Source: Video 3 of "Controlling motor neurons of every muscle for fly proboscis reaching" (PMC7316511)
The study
The authors describe the anatomy of the adult Drosophila melanogaster proboscis (the mouthparts: a first segment, the rostrum; a second, the haustellum; and the lip-like labella at the tip), and use genetic tools to test what its muscles and motor neurons do.

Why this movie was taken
It is part of the basic description of the proboscis joints. A fly is tethered by the thorax to a pin, and a sucrose droplet held on a syringe is offered to its legs. The head and the haustellum are glued, the haustellum either folded in or held out, to restrict movement to the rostrum joint. The two frames seen differ in droplet holder and fly position, so there is probably more than one clip. Side (sagittal) view, anterior up, ventral side to the right. Greyscale camera video, no fluorescent reporter. The magenta dot was added by the authors at the approximate rostrum joint. Genotype is not stated for this movie, probably wild type. Played at 1/3 speed; no clock or scale bar.

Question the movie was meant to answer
With the head and haustellum glued, what movement, if any, does the proboscis make when sucrose is offered, and about what point?

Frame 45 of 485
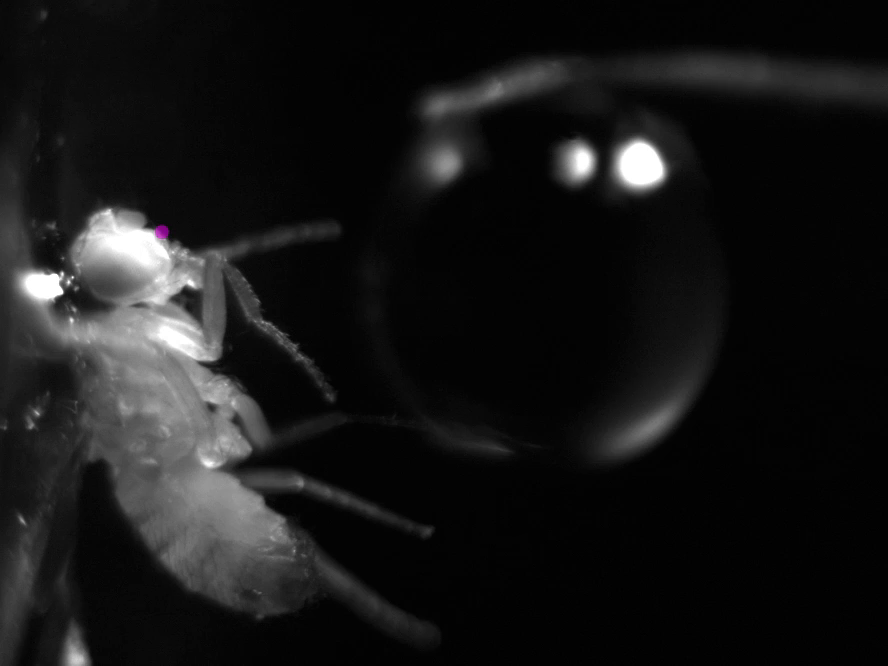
The fly is at rest with its proboscis drawn in, before any visible feeding response. The proboscis is a jointed limb: the rostrum hinges on the head, the haustellum folds on the rostrum, and the labella form the tip. From other work, sugar-sensing neurons in taste bristles on the legs and labella signal to the central nervous system, where circuits in the subesophageal zone drive proboscis motor neurons. Separate muscles then act at each joint; muscle 9, for instance, lifts the rostrum, and motor neuron 1 probably drives its active retraction (PMC5315463). Normally the joints unfold in a stereotyped sequence, which hides what each contributes. Gluing the head and haustellum should leave the rostrum free to move alone, so the test is whether it rotates, and whether it does so about the marked point at the front of the face.

The opening title names this condition "Haustellum glued in", so the second segment should stay folded. Only a short, bright stub of mouthparts projects beneath the head, between the eye and the bent foreleg, consistent with a retracted rostrum, though the foreleg partly hides it. The visible foreleg tips stop short of the sucrose droplet. A midleg tarsus overlaps the droplet's lower edge, but contact is uncertain in this projection, so the sugar may not yet have been tasted.

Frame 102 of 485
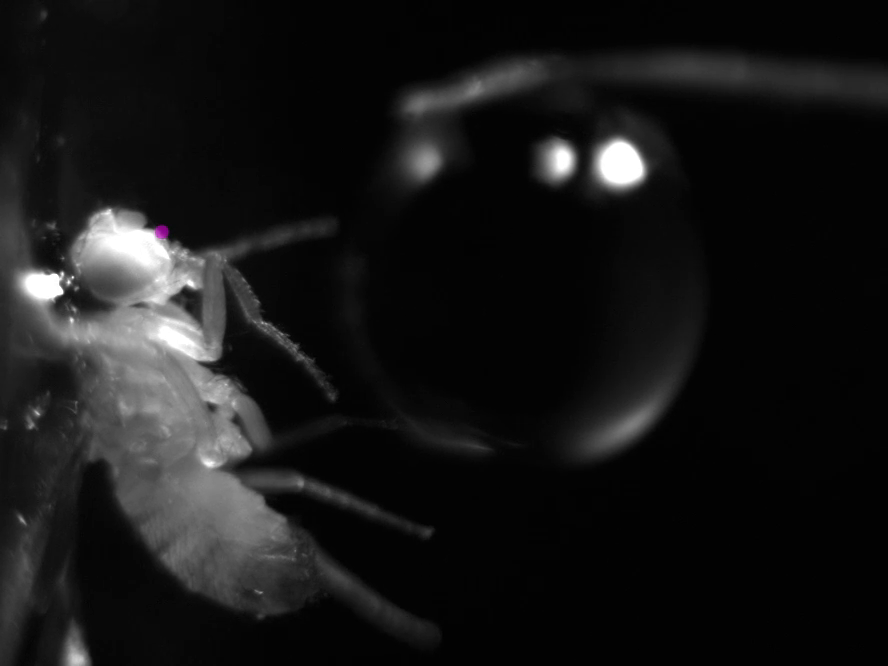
The fly still holds its proboscis retracted: the rostrum has not rotated, the mouthparts keep the same short projection beneath the eye, and head, thorax and abdomen stay in place. The feeding motor program has therefore not visibly started. The droplet glides toward the fly early in the interval and then stays put, but both visible foreleg tips still stop short of it.

The midleg remains the likeliest site of contact. Its thin tarsus stays still while the droplet's edge moves in to overlap its tip, whereas the bright streak beyond it travels with the droplet and so is probably a reflection in the liquid rather than part of the leg. If sugar is touching taste bristles there, the input has probably not yet been enough to recruit the rostrum motor neurons; midleg input may be weaker than foreleg input, or this fly may be poorly motivated. If there is no contact, stillness is simply the resting state. Either way, the marked pivot remains untested.

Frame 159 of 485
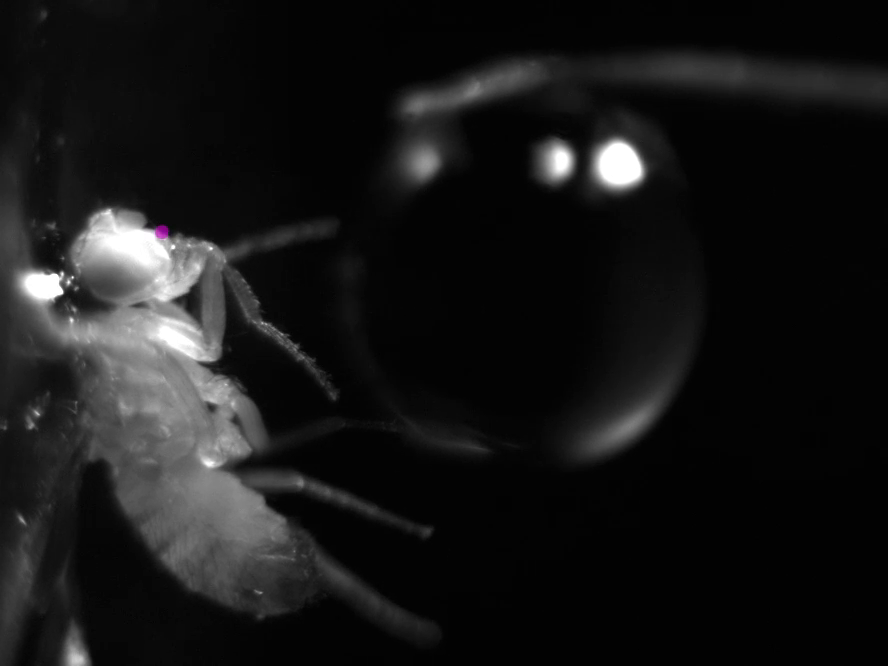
The fly has begun to swing its rostrum out. After staying retracted for most of the interval, the rostrum moves abruptly near the end: its front edge, which sloped down from the face, now runs almost straight out to the bent foreleg, and more of the segment is exposed below the eye. The head and body stay put, so this is movement at the rostrum joint, not a head lift.

The rostrum motor neurons have probably just been recruited, with muscle 9 the likely driver. The long stillness followed by a quick move suggests that a command threshold was crossed. The forelegs show no clear new contact with the droplet, so midleg taste input is a plausible trigger, but spontaneous extension remains possible.

Tissue beside the marked point shifts little while the outer part travels further, as expected for rotation about a hinge there. One partial swing cannot fix the pivot precisely, and the foreleg still hides the tip, so I can't see whether the glue is holding the haustellum folded.

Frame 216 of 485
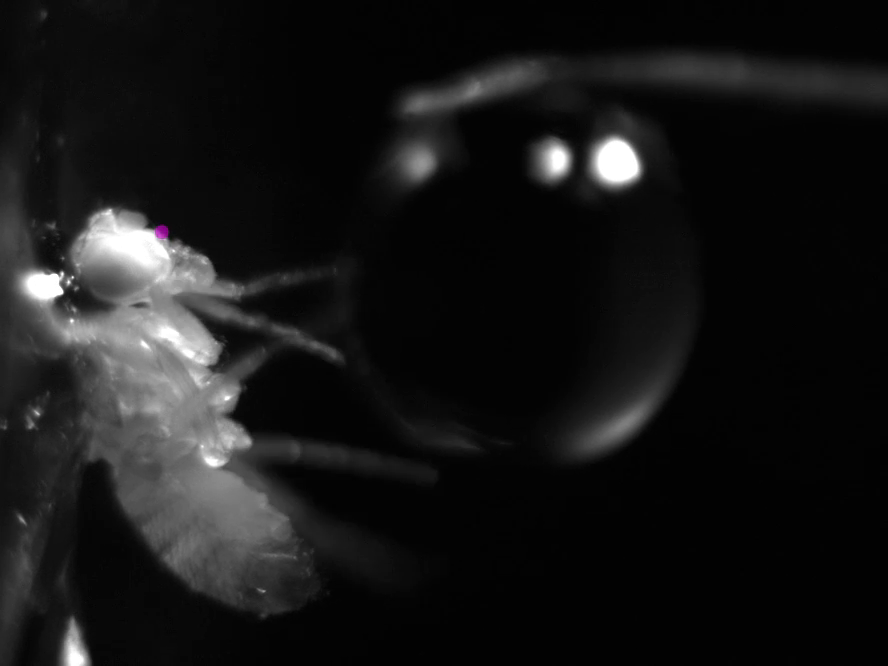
The rostrum completes its outward swing, then swings back to about its resting slope. It first rises until its upper edge runs almost straight out from the face and stays near there briefly. It then drops back through about 35°, fast at first and then slowly, until the edge slopes down from the marked point as it did before the response, while the head remains still. With the foreleg out of the way, the segment ends in a short, blunt tip and no long haustellum reaches for the droplet, as expected with the haustellum glued in.

The near foreleg reaches the droplet's edge around peak extension, after the rise had begun, and both forelegs later reach toward it, so foreleg taste may sustain feeding drive but did not clearly start it. Rostrum motor drive probably fell, with retractors or joint elasticity pulling the segment back. Legs moving against the mouthparts could also have pushed it.

In both directions the base stays near the marked point while the tip sweeps an arc, and the return fits a rotation about a point close to the mark, strengthening the case for a hinge there. Legs cover the underside, so complete retraction can't be checked.

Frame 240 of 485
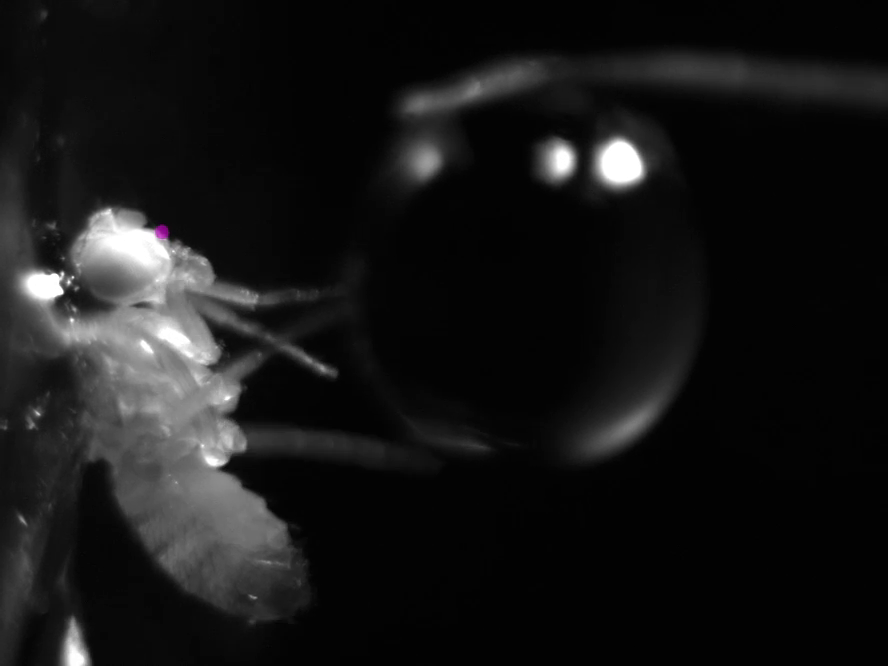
The fly keeps its rostrum lowered at about its resting slope while its rear legs swing repeatedly. The segment slopes down from the marked point as it did before the response, with no second extension. Its motor drive therefore seems low and steady: retractor tone, joint elasticity or the glued haustellum may set this posture.

The swinging legs, apparently hindlegs, sweep back toward the abdomen, forward and back again, and the abdomen curls slightly. Leg circuits in the ventral nerve cord are probably driving this, as struggling or searching on the tether. The rostrum does not follow the strokes, so they are not moving it mechanically. One foreleg remains at the droplet's edge, the other lifts briefly and then sinks away, and a midleg also reaches the edge, so possible sugar contact is not evoking another extension here.

The streak at the droplet's lower edge stays when these legs swing clear, so it is a reflection. The thin midleg tarsus that ended at the edge before the swing was separate from it, so a midleg trigger is still possible but unproven.

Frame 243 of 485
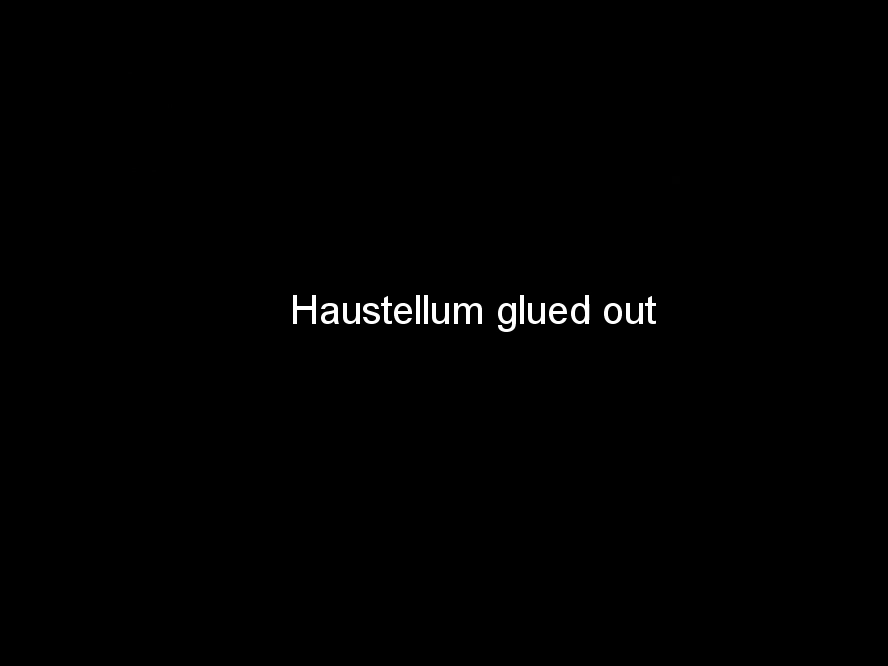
No fly is in view now: the first clip, labelled glued in, has ended and a title card announces the second condition, the haustellum glued out. That clip ended with the rostrum's front edge back at about its starting slope, so one outward swing and its return were seen, although legs hid the underside and complete retraction could not be confirmed.

The new condition asks whether rostrum rotation depends on haustellum posture. A haustellum held out makes the moving limb longer, so the same angle at the rostrum joint should carry the tip through a wider arc, making the pivot easier to judge. It also moves mass away from the hinge, so rostrum muscles probably have to produce more torque, which could slow the swing. If the rostrum again turns about the marked point, its hinge and muscles can work without haustellum unfolding; a shifted pivot or sliding base would argue against a simple fixed hinge.

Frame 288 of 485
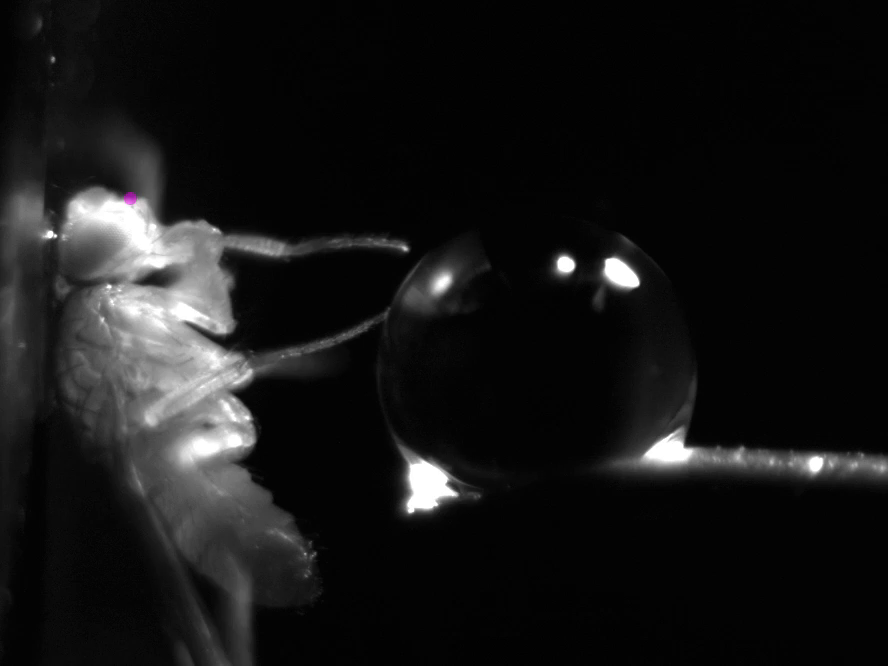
The second condition opens with a tethered fly whose feeding response can't yet be judged, because this single view gives a starting posture rather than a movement. The head sits close to the thorax with the marked joint at the front of the face. The tissue below it probably belongs to a rostrum still drawn in, but it merges with what looks like a bent foreleg, so I can't separate the haustellum or confirm that it is held out.

One leg, probably a midleg, reaches the droplet's edge, while the foreleg above stops just short. If that tarsus is truly touching, its taste bristles may already be signalling sugar, though depth is uncertain in this projection. Sugar input and motor output need not coincide: taste must pass through central circuits, where hunger sets the threshold for recruiting rostrum motor neurons. The useful test is whether this limb now swings about the same point as in the folded condition.

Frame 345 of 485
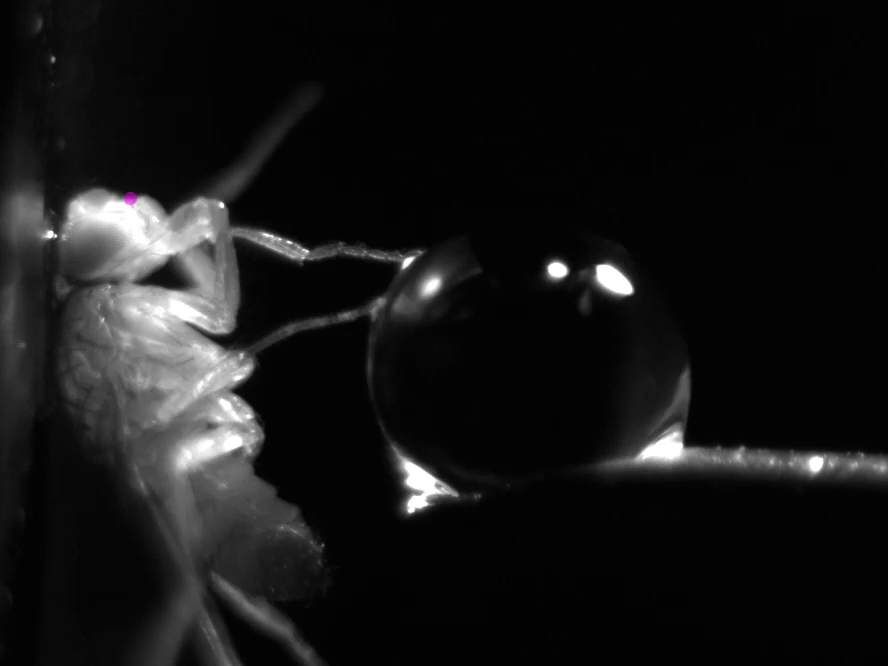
The fly samples the sucrose with its legs and, at the very end, starts to swing its rostrum out. The midlegs repeatedly reach and leave the droplet. The forelegs wave above and in front of it until one tarsus settles on its edge, where a bright spot at the tip suggests liquid wetting it; a midleg tarsus is wetted at the same moment. Sugar-sensing bristles on both legs are therefore probably being stimulated.

For most of the interval the proboscis stays lowered. When the forelegs move away from the face they expose a stalk with a rounded, downturned tip, which fits a haustellum held out and ending in the labella. One camera picture after the two tarsi are wetted, the tip has risen by nearly half its eventual swing, to about the level of the marked joint. The bent foreleg overlaps it there, but the rounded outline rises as a whole while the head stays put, so this is probably the first rostrum rotation, with muscle 9 the likely driver. The timing makes leg taste a plausible trigger, although a midleg held the droplet's edge earlier without evoking a swing, so foreleg input, the combination, or chance timing may matter.

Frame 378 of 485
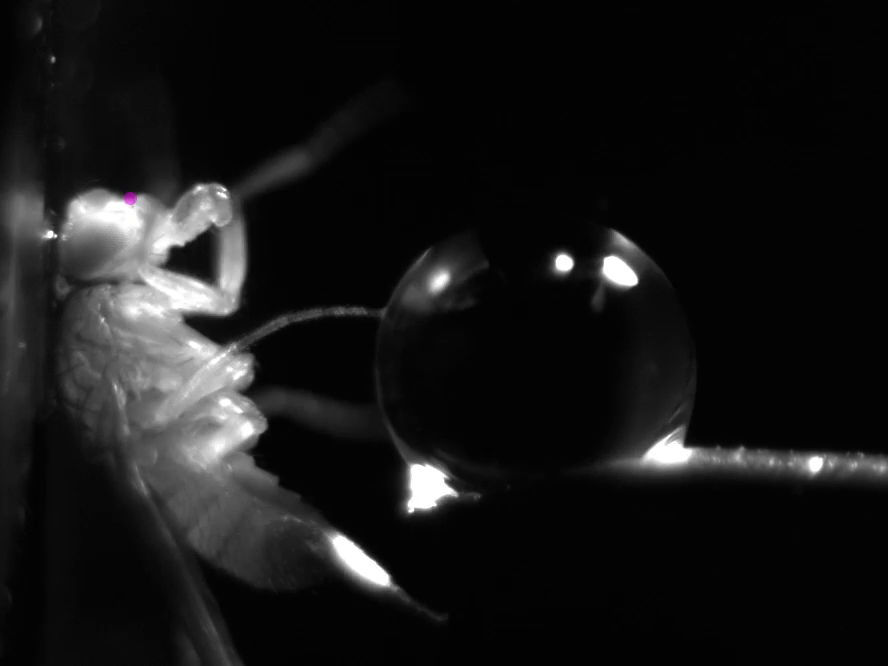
The fly completes a fast outward swing of its rostrum with the haustellum held out, then bobs it. Within two camera pictures the proboscis rises until its rounded tip, probably the labella, stands above the marked joint. It then dips and rises several times, peaking late in the interval, so drive to the joint already fluctuates. The head stays still and tissue beside the marked point shifts little, again fitting rotation at the rostrum hinge without haustellum unfolding.

A foreleg tarsus is on the droplet just before and during the rise, so foreleg sugar taste is a plausible trigger, with muscle 9 the likely driver. Extension outlasts this contact: the forelegs leave, but the nearer midleg regains the droplet's edge, and its taste input or lingering central activity could sustain motor drive.

After the late peak the tip sinks by nearly 20°, less than half of the whole swing, and stays well extended. A foreleg lies along the underside at that peak and bends against the tip afterwards, so leg contact as well as changing muscle drive could explain this. The dips before it happen without a leg pressing on the tip.

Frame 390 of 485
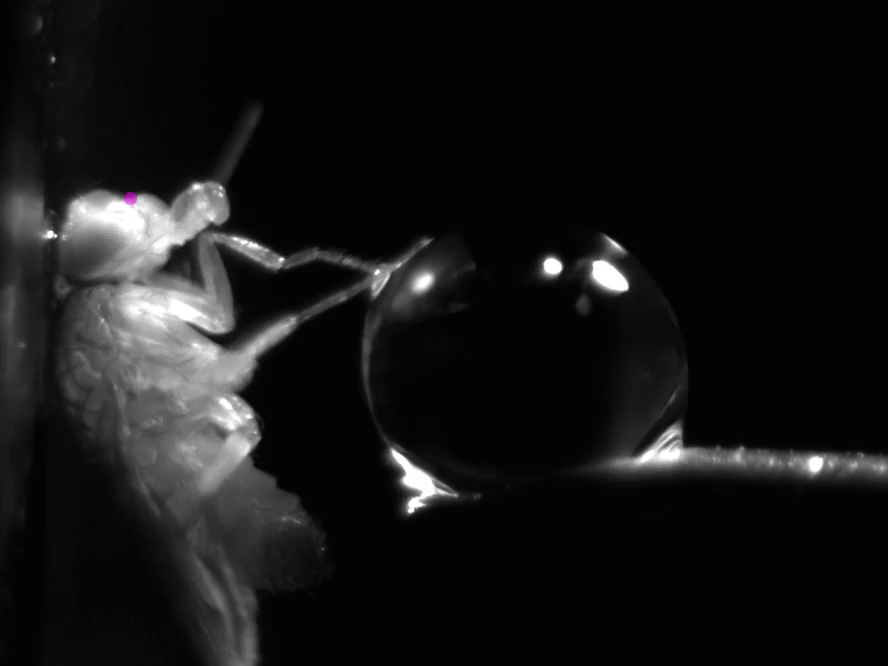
The fly keeps its rostrum extended but lets it sag and then lift again as its legs regain the sugar. Over the first three camera pictures the tip sinks by a few degrees, to just below its last height, and in the final one it climbs back, while the head does not move. The midleg lets go and folds in, then swings back. Meanwhile the nearer foreleg straightens until its tarsus settles on the droplet, and both tarsi end together at its edge. The liquid bulges toward them while its holder stays put, so this contact is real: the legs are wetted and pulling the droplet.

Bristles on both tarsi can now signal sugar, and the lift arrives as the second tarsus takes hold, so leg taste may be reinforcing extensor drive, though one coincidence cannot show cause. The slow sag before it suggests muscle tone declining rather than a joint at its limit. A foreleg still passes beneath the tip, so a small mechanical push remains possible. With so little rotation, this interval adds little about the pivot.

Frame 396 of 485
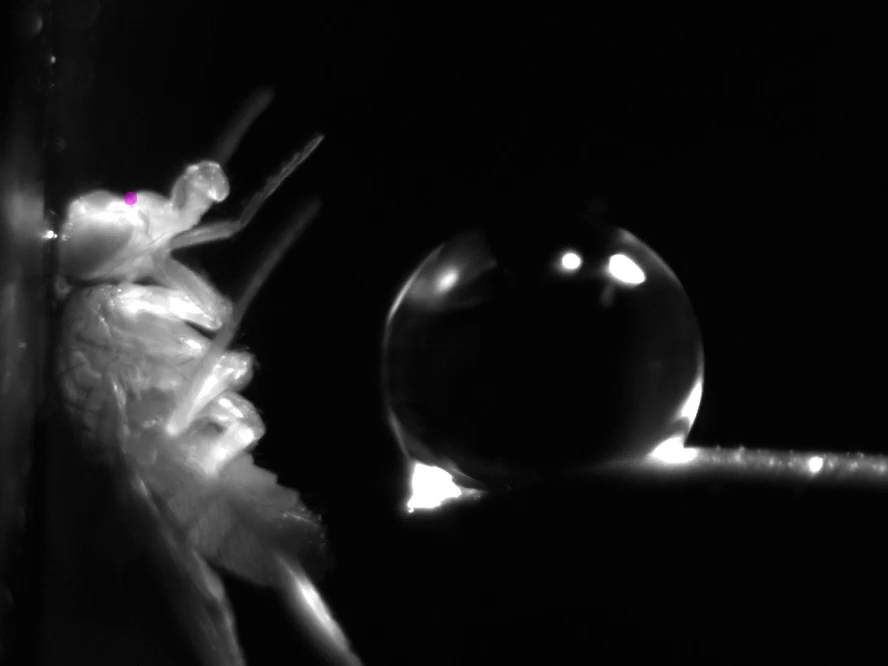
The fly swings its rostrum up again, by about 15°, then holds it there as its legs let go of the sugar. The tip climbs in one camera picture, back to roughly the height of its first swing, while the midleg tarsus is still stuck to the droplet and both tarsi have just been wetted. A fresh burst of muscle 9 drive, probably fed by leg taste, is plausible.

The foreleg comes off first and the midleg follows. The droplet then recoils from the fly, confirming that the wetted tarsi had been pulling it. The proboscis stays up after both legs leave, so ongoing contact is not needed to hold it there; sustained motor activity is more likely, though only one further picture is seen.

The head stays still, and tissue by the marked point moves far less than the tip, again fitting a hinge near there. The outer part turns more steeply than its path about the mark alone would predict, so the true pivot may lie slightly off the mark, or the glued haustellum may give slightly.

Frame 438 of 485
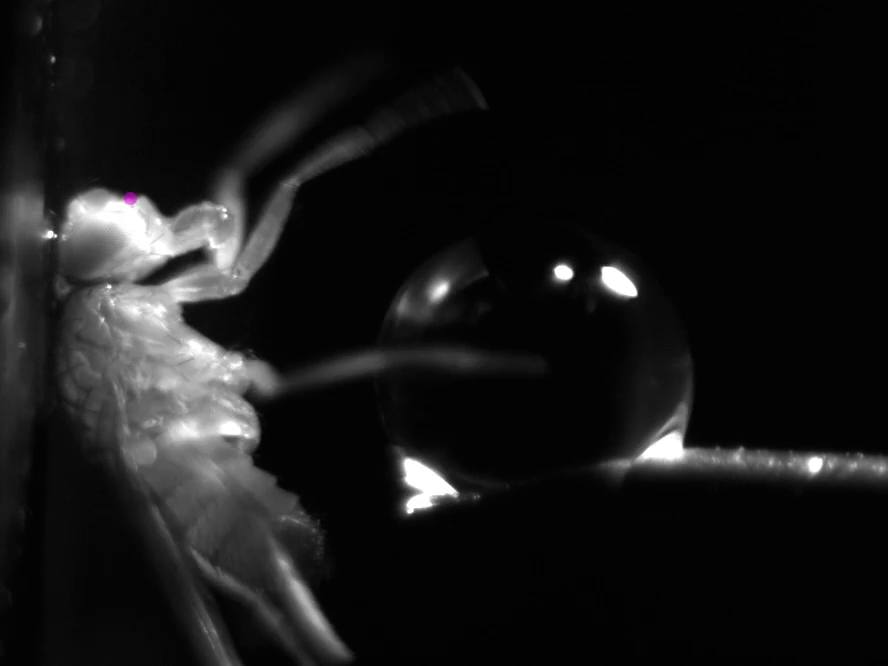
The fly now lowers and raises its rostrum repeatedly. From its high position the tip dips to about the level of the marked joint, jumps up, sags slowly through most of the interval, rises again, and ends at its lowest point, only about 10° above where it was held before the first swing. The drive is therefore fluctuating, probably muscle 9 activity waxing and waning, with retractors or joint elasticity lowering the segment.

A midleg tarsus grips the droplet through the middle of the interval, bending its edge. The first rise comes as that tarsus takes hold, but the sag and the second rise both happen while the grip continues. Sugar taste may therefore prompt some strokes without timing each one, and central circuits or proprioceptive feedback probably shape the rest. From other work, steady activation of sweet taste neurons also gives repeated extensions (PMC5315463). Forelegs brushing the tip could cause some dips, though it also stands high with a leg against it.

Through these swings the head holds still and the tip sweeps an arc, with its distance from the marked point changing by only about a tenth. The motion is best matched by rotation about a point slightly deeper in the face than the mark, so a hinge near the mark is well supported, but not one exactly on it.

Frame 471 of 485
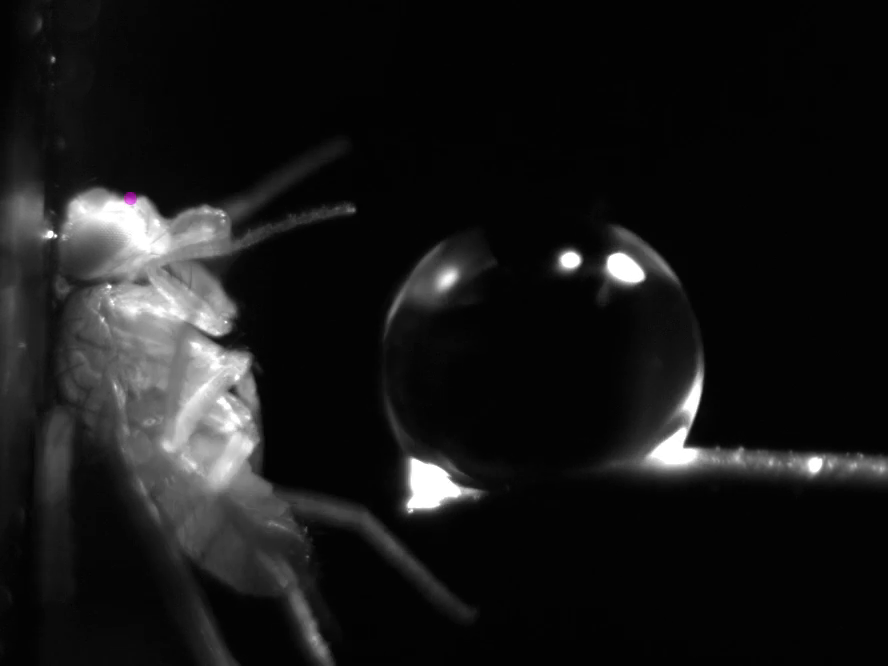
The fly now holds its rostrum still in the lowered posture where the last dip ended, about 10° above where it was held before the first swing. Its upper outline stays just below the level of the marked joint, apart from a spell when a foreleg hides it, so the repeated up-and-down strokes have paused. A midleg tarsus grips the droplet for most of this time, drawing its surface toward the fly, then slackens and lets go, and the droplet recoils. Sugar contact therefore evokes no new lift and its loss brings no drop. Extensor drive is probably low or absent, perhaps because taste neurons adapt or feeding drive wanes when no sugar reaches the labella, though passive joint elasticity could also set this posture.

The nearer foreleg folds back across the proboscis without visibly displacing it, which weakens leg brushing as the cause of the earlier dips. Without rotation, the pivot gains no new test; the earlier arcs in both glued conditions remain the evidence for a hinge near the mark.

